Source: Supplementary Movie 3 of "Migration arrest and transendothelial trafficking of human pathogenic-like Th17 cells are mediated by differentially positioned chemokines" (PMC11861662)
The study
The authors sort CD4+ T cells from healthy donors' blood into subgroups by surface levels of the chemokine receptors CCR6 and CCR2, perfuse them through flow chambers lined with cultured human endothelial cells, and film how each subgroup interacts with the cell layer.

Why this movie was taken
It is one of a set comparing five subgroups without inhibitors. This one shows memory T cells with low CCR6 and no or little CCR2 (CCR6-low CCR2-negative). The layer is a monolayer of umbilical vein endothelial cells (HUVECs) pre-treated with the inflammatory cytokine TNF-α for 18-20 h. Single panel, greyscale transmitted light (20x DIC), no fluorescent marker. Shear stress was 0.75 dyne/cm² for 4 min, then 3 dyne/cm² for 16 min, at 37 °C. Flow direction is not stated. Images were acquired at 4 per second; this file has 100 frames, about 12 s apart if evenly spaced. The printed clock runs from 0 to about 20 min. Scale bar 100 µm.

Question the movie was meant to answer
How do T cells of this subgroup behave when they meet the endothelial layer under flow, and does this change over the recording?

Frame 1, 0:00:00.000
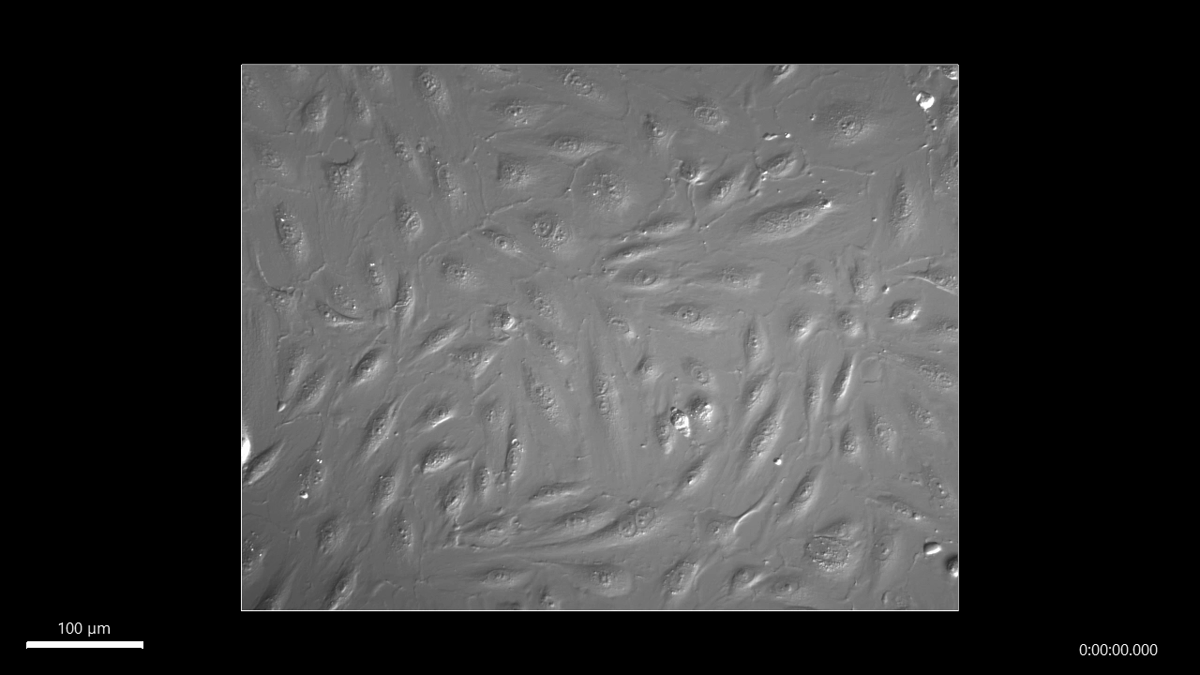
The endothelium is waiting as an inflamed vessel wall, with almost no T cells on it yet. The HUVECs form a near-continuous sheet of flat, often spindle-shaped cells. Nuclei with nucleoli and surrounding granular cytoplasm mark the thick cell centres, while thin ridges trace some of the borders where neighbours meet. The cells' long axes point different ways in different patches, so the layer has not aligned to a flow.

From other work, 18-20 h of TNF-α makes such cells display E-selectin, VCAM-1 and ICAM-1 and present chemokines, including the CCR2 ligand CCL2 and the CCR6 ligand CCL20. None of these can be seen here. A T cell carried past would normally tether and roll on selectins or VCAM-1, arrest when chemokine signals activate its integrins, then spread, crawl and squeeze through the layer. The low-shear phase lets cells accumulate; the rise to 3 dyne/cm² tests how firmly they hold. The question is how far memory cells get with little CCR6 and little or no CCR2.

The few bright, refractile bodies, such as the irregular pair among the HUVECs in the close-up, are probably rounded or dying endothelial cells or remnants. One or two smooth ones near the field's edge could be early T cells, and only later frames can tell.

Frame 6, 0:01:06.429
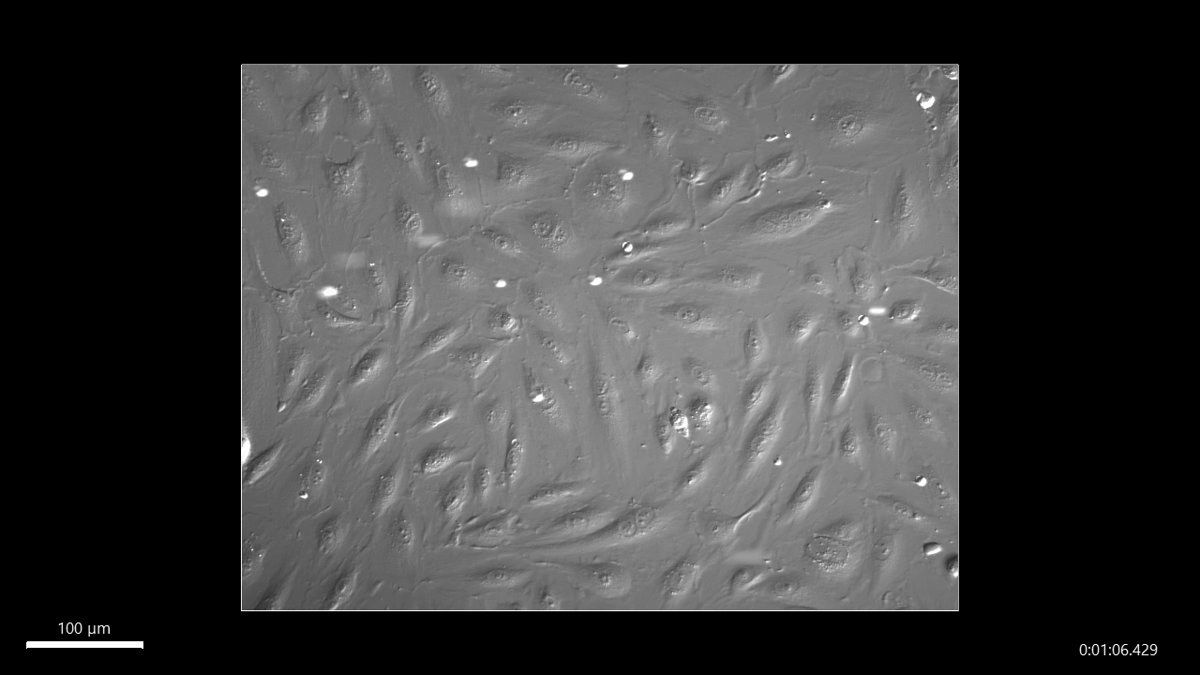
The first T cells have reached the endothelium, and the low-shear phase is sorting those that catch from those that pass. None are evident at 13 s. The first appear at about 27 s at one side of the field, hinting that this side is upstream, and around a dozen are in view by 66 s. Faint, blurred streaks are probably cells carried above the layer. Brighter, slightly smeared cells are moving close to it, some perhaps rolling, but most are gone 13 s later, so their contacts, if any, are brief.

Three cells have kept contact for at least 13 s. One, among converging HUVECs near the presumed upstream side, has stayed within about 2 µm since 40 s. Two others, present since 53 s, have each moved downstream, by about 7 and 11 µm, so they are probably rolling slowly or held by yielding bonds. All three are compact and round. The first probably arrested through VLA-4 or LFA-1 binding VCAM-1 or ICAM-1, so little CCR6 and CCR2 does not prevent capture; other chemokine receptors may supply the signal.

The smooth edge bodies noted earlier predate this arrival, stay put and look larger than these T cells, so they are probably not early T cells.

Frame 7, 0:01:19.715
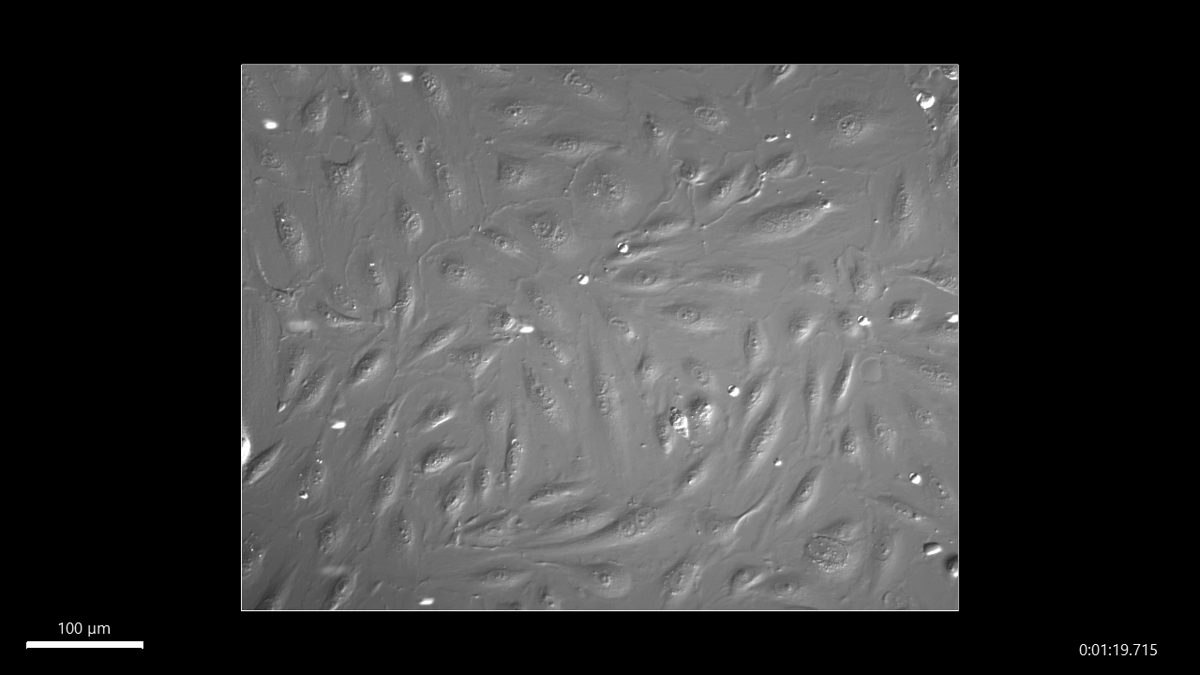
Most T cells are still only visiting the endothelium, while a small minority is held. Of about a dozen bright T cells over the HUVECs at 66 s, some eight, including one over an endothelial cell body, have gone 13 s later and others have taken their places. Their contacts, if they made any, were too short-lived for firm adhesion. The smeared outlines are consistent with cells moving near the surface, but frames this far apart cannot separate rolling from floating past.

About four cells seem to persist across the interval. Two have shifted only about 4–5 µm, and a third, if it is the same cell, about 10 µm. All three shifts are toward the same side, so this is probably slow, drag-driven rolling on breaking and reforming bonds rather than crawling.

The fourth, held among the converging HUVECs since 40 s, has barely moved but is no longer round: a small bright lobe now protrudes from its upstream side. This may be a first protrusion driven by actin, or a tail stretched by drag. A further round, sharp cell has appeared and may have just been captured. None has entered the layer.

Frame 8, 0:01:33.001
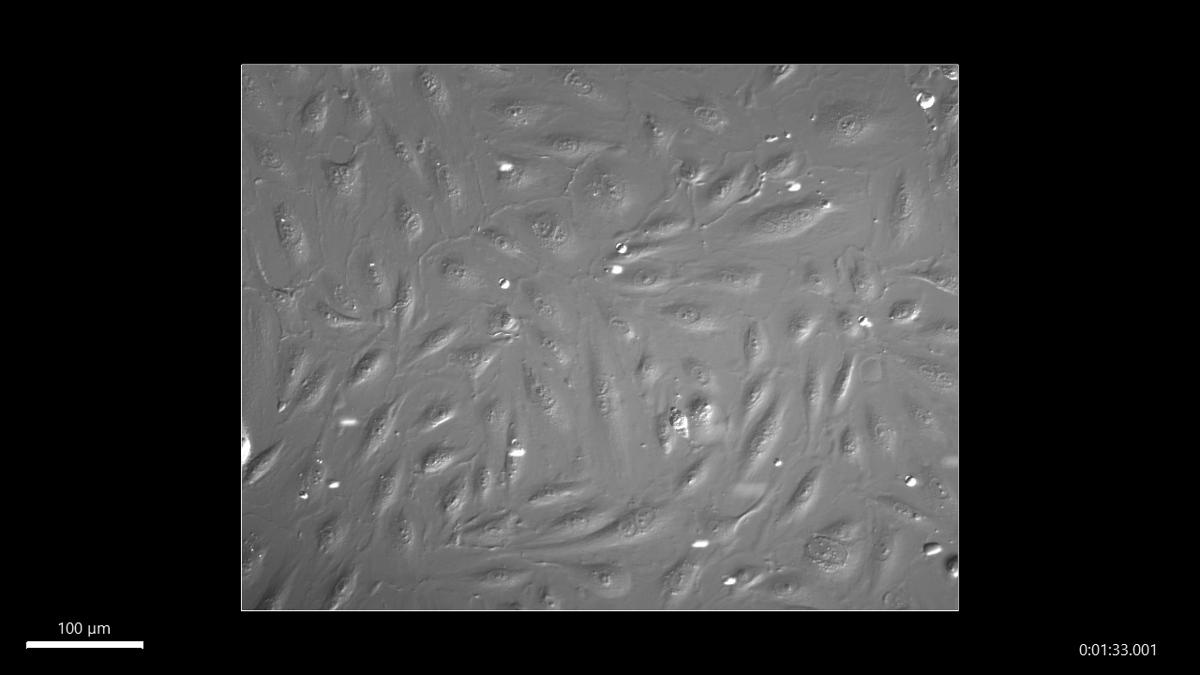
Firm adhesion remains rare, and some of the holds are proving reversible even at low shear. In the close-up, two sharp, round T cells have left the spots they occupied at 80 s. One has no obvious counterpart nearby and has probably detached. The other may be the similar cell now about 70 µm further along in the presumed downstream direction. If so, it averaged roughly 5 µm/s, which fits rolling, although release of one cell and capture of another would look the same. A sharp, round outline therefore marks a slow or briefly halted cell, not necessarily an arrested one.

The T cell at the tip of a spindle-shaped HUVEC has shifted only 1–2 µm, and a round one near the presumed upstream side about 4 µm the same way, so both probably resist most of the drag. The T cell among the converging HUVECs is also held, and its lobe has grown: it is now about 14 µm long instead of 10 µm, with a round part and an irregular extension on its upstream side. Early spreading is likely, although drag on a trailing tail could look similar. The other bright, smeared cells have mostly been replaced, so transient visits still dominate.

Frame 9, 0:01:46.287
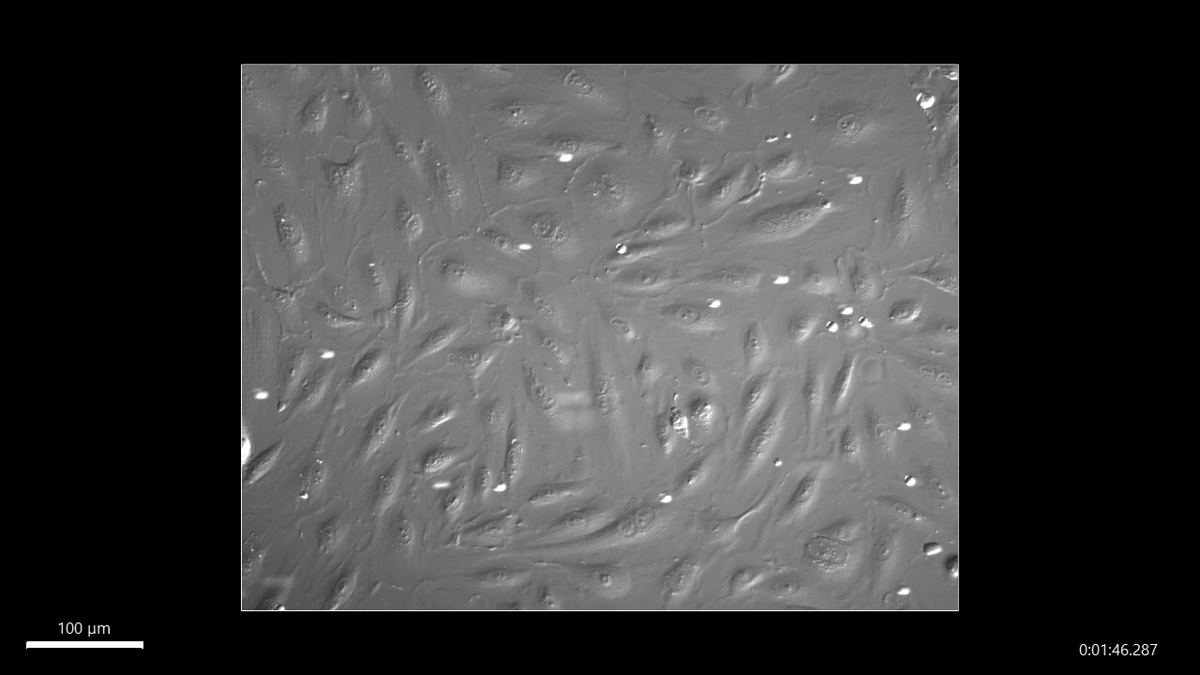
The endothelium is still letting most T cells go, while a few have become almost immobile at low shear. The T cell at the tip of a spindle-shaped HUVEC in the close-up has now moved less than about 1 µm in 13 s, and so has a round one near the presumed upstream side. Their earlier slow creep has probably given way to firm integrin-mediated arrest without spreading or crawling. The third held T cell, among the converging HUVECs, has also moved only about 1 µm but keeps an elongated shape, a round end with an irregular lobe on its upstream side. The shape has lasted about 26 s, which favours active spreading over a passing distortion.

Holding still fails elsewhere. A sharp, round cell at the close-up's edge has left its place, and the bright cell that lay just beside the arrested one is gone, so its contact was brief.

Two new T cells, one sharply round, now lie within about 30 µm of the elongated cell. An adhesive endothelial patch, capture aided by the held cell, or chance could explain this; whether they stay will help tell.

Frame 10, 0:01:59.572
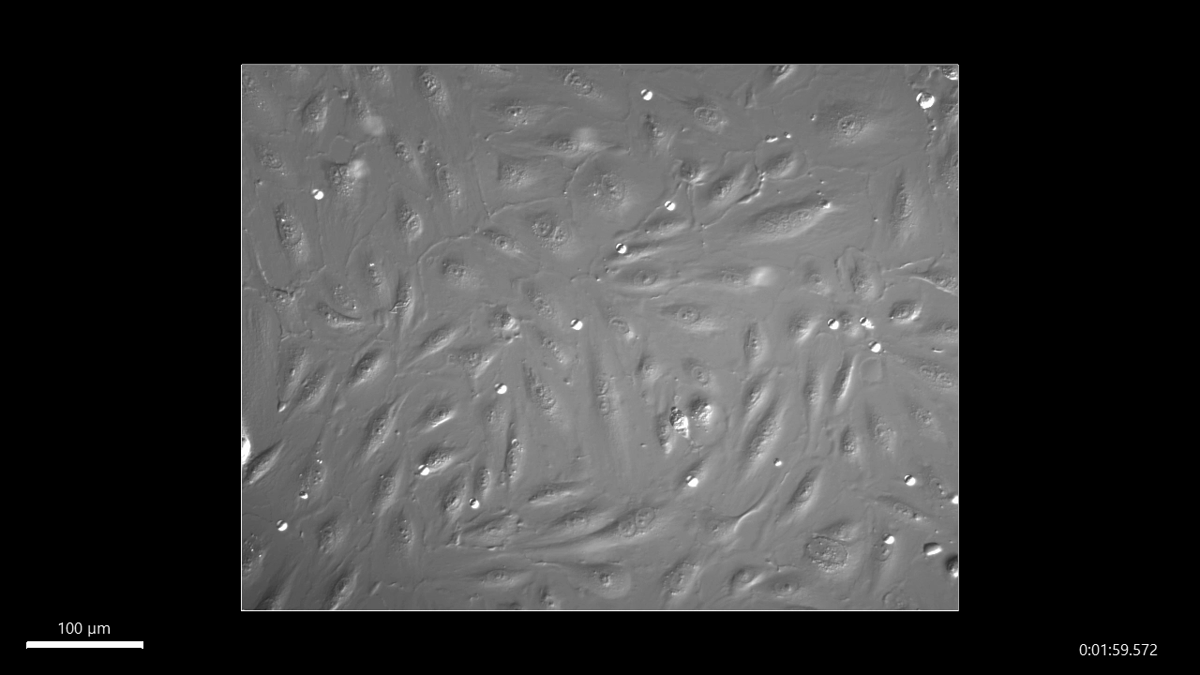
The flow itself seems to have slackened at this moment, so the T cells' sudden roundness need not mean a wave of arrest. About a dozen sharp, round T cells now lie over the HUVECs where smeared ones were scattered 13 s ago. Even the out-of-focus cells above the layer appear as round blurs rather than streaks, and those cannot be held by endothelial adhesion. A brief pause or dip in flow is the likeliest cause, though a shorter exposure would look similar. Roundness here therefore cannot separate captured cells from drifting ones; only staying put can.

By that test, the T cell at the spindle-shaped HUVEC's tip and the round one near the side remain fixed, consistent with firm integrin-mediated arrest. The T cell among the converging HUVECs is held too and remains elongated, about 15 µm long; since 40 s it has edged some 6 µm, partly against the presumed flow, which drag would not do. Of the two newcomers beside it, the round one has stayed within about 2 µm, while the smeared one has gone. Another T cell now lies about 20 µm away, so a locally adhesive patch remains possible but unproven.

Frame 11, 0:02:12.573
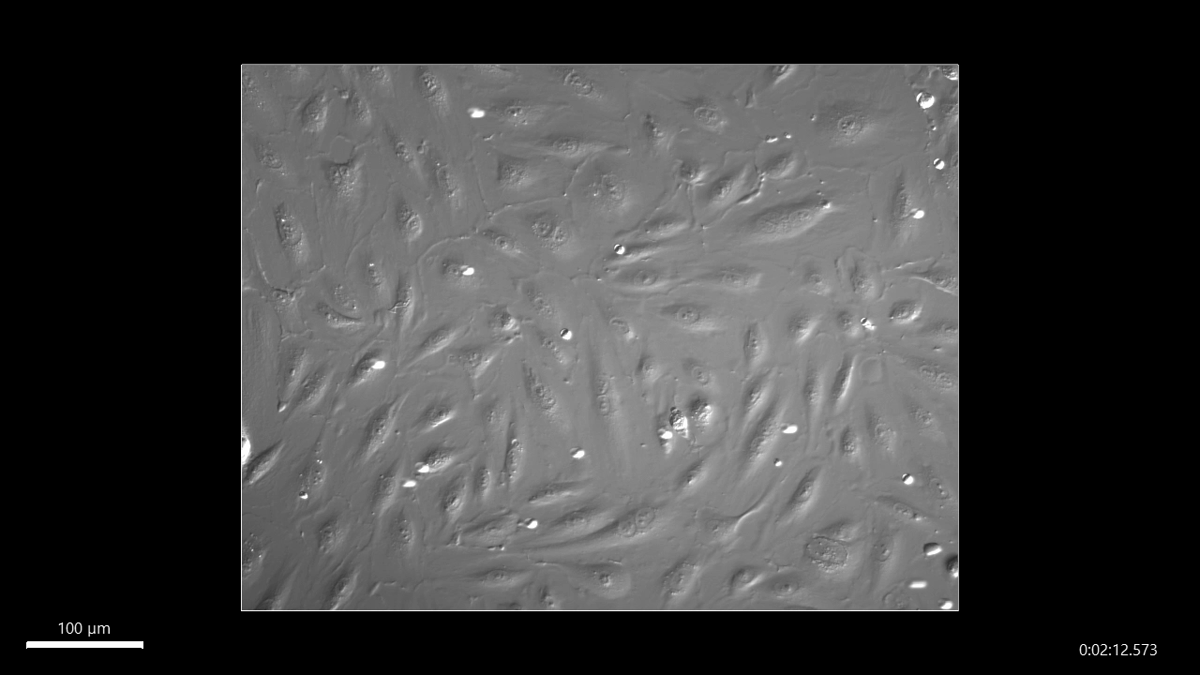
Flow has evidently picked up again, and most of the T cells that looked arrested 13 s ago have been swept off the endothelium. Moving cells are elongated once more, and roughly ten of the round cells from the previous frame are gone, with smeared newcomers elsewhere. This supports a brief slackening of flow rather than a wave of adhesion.

The T cell at the spindle-shaped HUVEC's tip and the round one near the side have stayed, each shifting 1–2 µm the same way, so their integrin bonds probably resist the drag while yielding slightly. The T cell among the converging HUVECs has not slipped with them. Its round part is shrinking as the irregular upstream lobe fills out, as if the cell body were moving forward into a spread front. Both T cells beside it, including the round one that had stayed, are gone, which weakens the idea of a locally adhesive patch.

In the close-up, a round T cell lies about 12 µm from an earlier cell's position, diagonal to the smears. It may have moved slowly or be a replacement. No T cell is visibly inside the layer.

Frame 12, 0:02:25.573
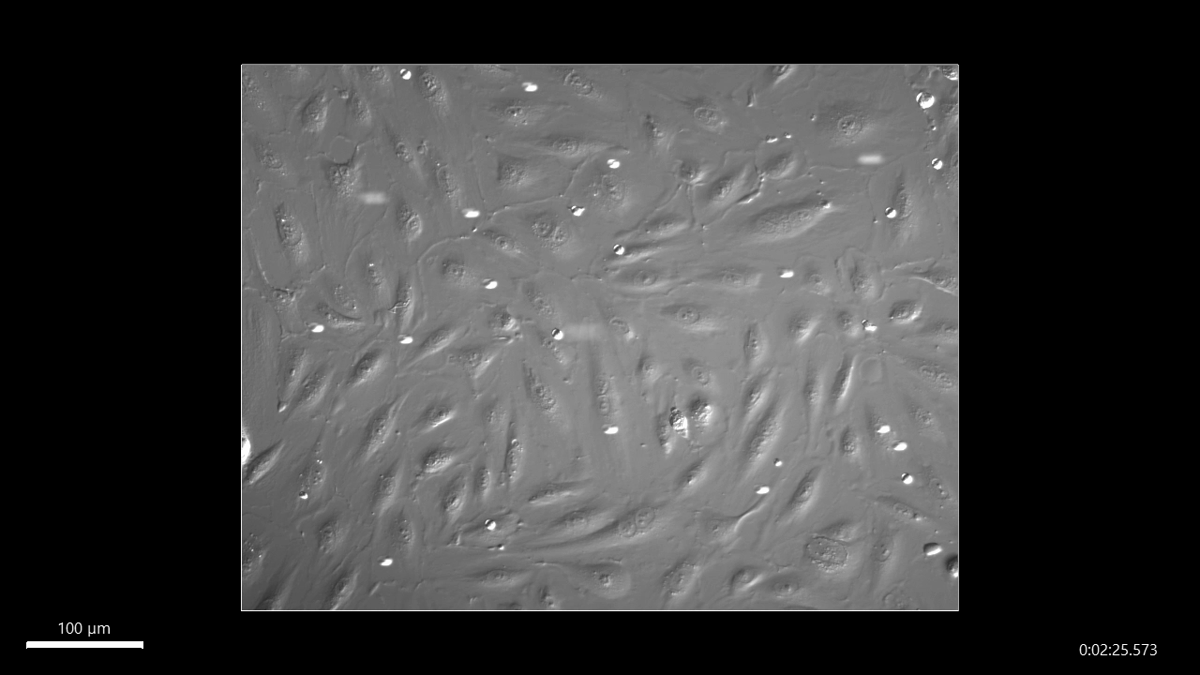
One T cell is now probably crawling on the endothelium while others are only slowed or briefly caught. The T cell among the converging HUVECs has moved about 3 µm in 13 s, against the presumed flow and partly across it, and most of its body now lies in the irregular front, with only a small round remnant behind. Drag would carry it the other way, so active, actin-driven crawling on integrins is the best reading.

In the close-up, the round T cell left unresolved last time has probably crept about 7 µm along the axis of the smears, in the presumed downstream direction. That averages about 0.5 µm/s, consistent with slow rolling on bonds that break and reform, perhaps through selectins or VCAM-1–VLA-4. Outside the close-up, two other cells have possible counterparts 23 and 36 µm downstream, but replacement could explain both.

The T cell at the spindle-shaped HUVEC's tip and the round one near the side have moved no more than about 1 µm, so firm arrest remains likely but rare. A newly seen, sharp T cell has a slightly irregular outline; this alone does not show spreading. Most other bright cells have been replaced, so brief visits still dominate.

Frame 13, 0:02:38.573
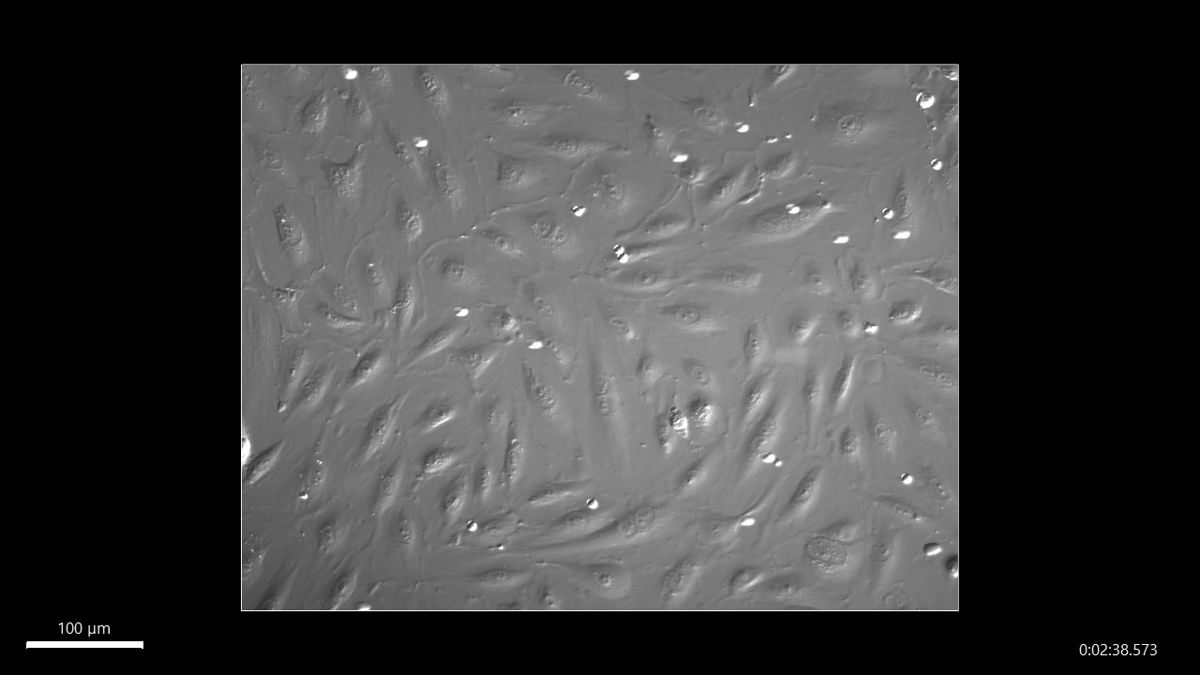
Capture is still selective, but one arrested T cell now has company. In the close-up, a T cell at one end of an elongated HUVEC has not moved measurably, and a second, sharply outlined T cell now appears to touch it. Its sharp outline suggests it is moving slowly, though one frame cannot show that it is held. The endothelium there may be especially adhesive, or the arrested cell may have caught or slowed the newcomer; other work shows such leukocyte-to-leukocyte capture through L-selectin and PSGL-1. Chance is also possible.

The T cell among the converging HUVECs has lost its last round part and is now a broad, irregular body that has advanced another 1–2 µm against the presumed flow and across it, as expected of a spread, crawling cell. The slightly irregular T cell near the pair has stayed within about 1 µm, so it is probably firmly held. Another T cell near the presumed upstream side has slipped 2–3 µm downstream, as if its bonds yield slowly under drag. Outside the close-up, a round cell may have rolled about 16 µm, roughly 1.2 µm/s, unless it is a replacement. Most others have been replaced, and none is visibly entering the layer.

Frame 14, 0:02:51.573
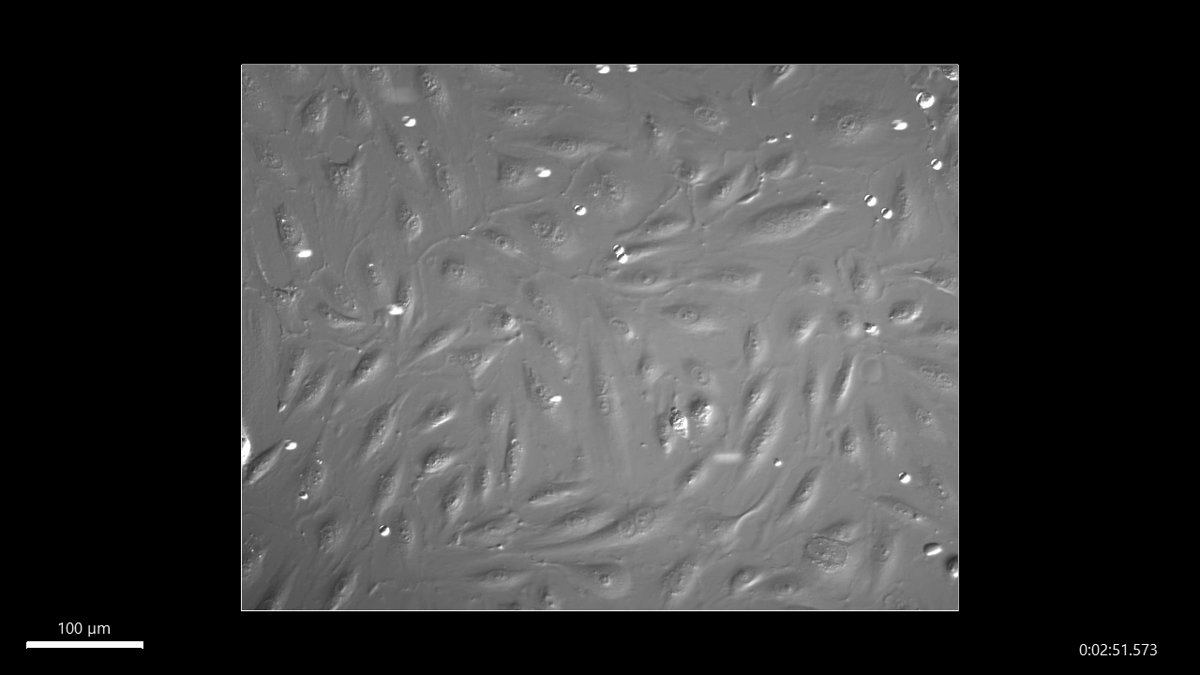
The endothelium is now holding both T cells of the touching pair, so the newcomer's arrival was more than a passing visit. Neither has shifted by more than about 1 µm in 13 s. Probably the newcomer has its own integrin bonds to the HUVEC, although it could be leaning on or bound to its neighbour. Sticky endothelium and capture by the first T cell both remain possible.

Near the presumed upstream side, the T cell that had been slipping has moved less than about 1 µm, as if its bonds have firmed up. A second round T cell now lies about 18 µm downstream of it, but could be arrested or only slowed. The slightly irregular cell near the pair has rounded up and shifted 1–2 µm against the presumed flow. The T cell among the converging HUVECs stays irregular and continues the same way by about 1 µm.

Elsewhere release continues: two round cells on the lower endothelium have left their places. One might have rolled to a similar cell about 75 µm downstream (nearly 6 µm/s), unless that is a replacement. The smeared cells have mostly turned over, and no T cell is visibly entering the layer.

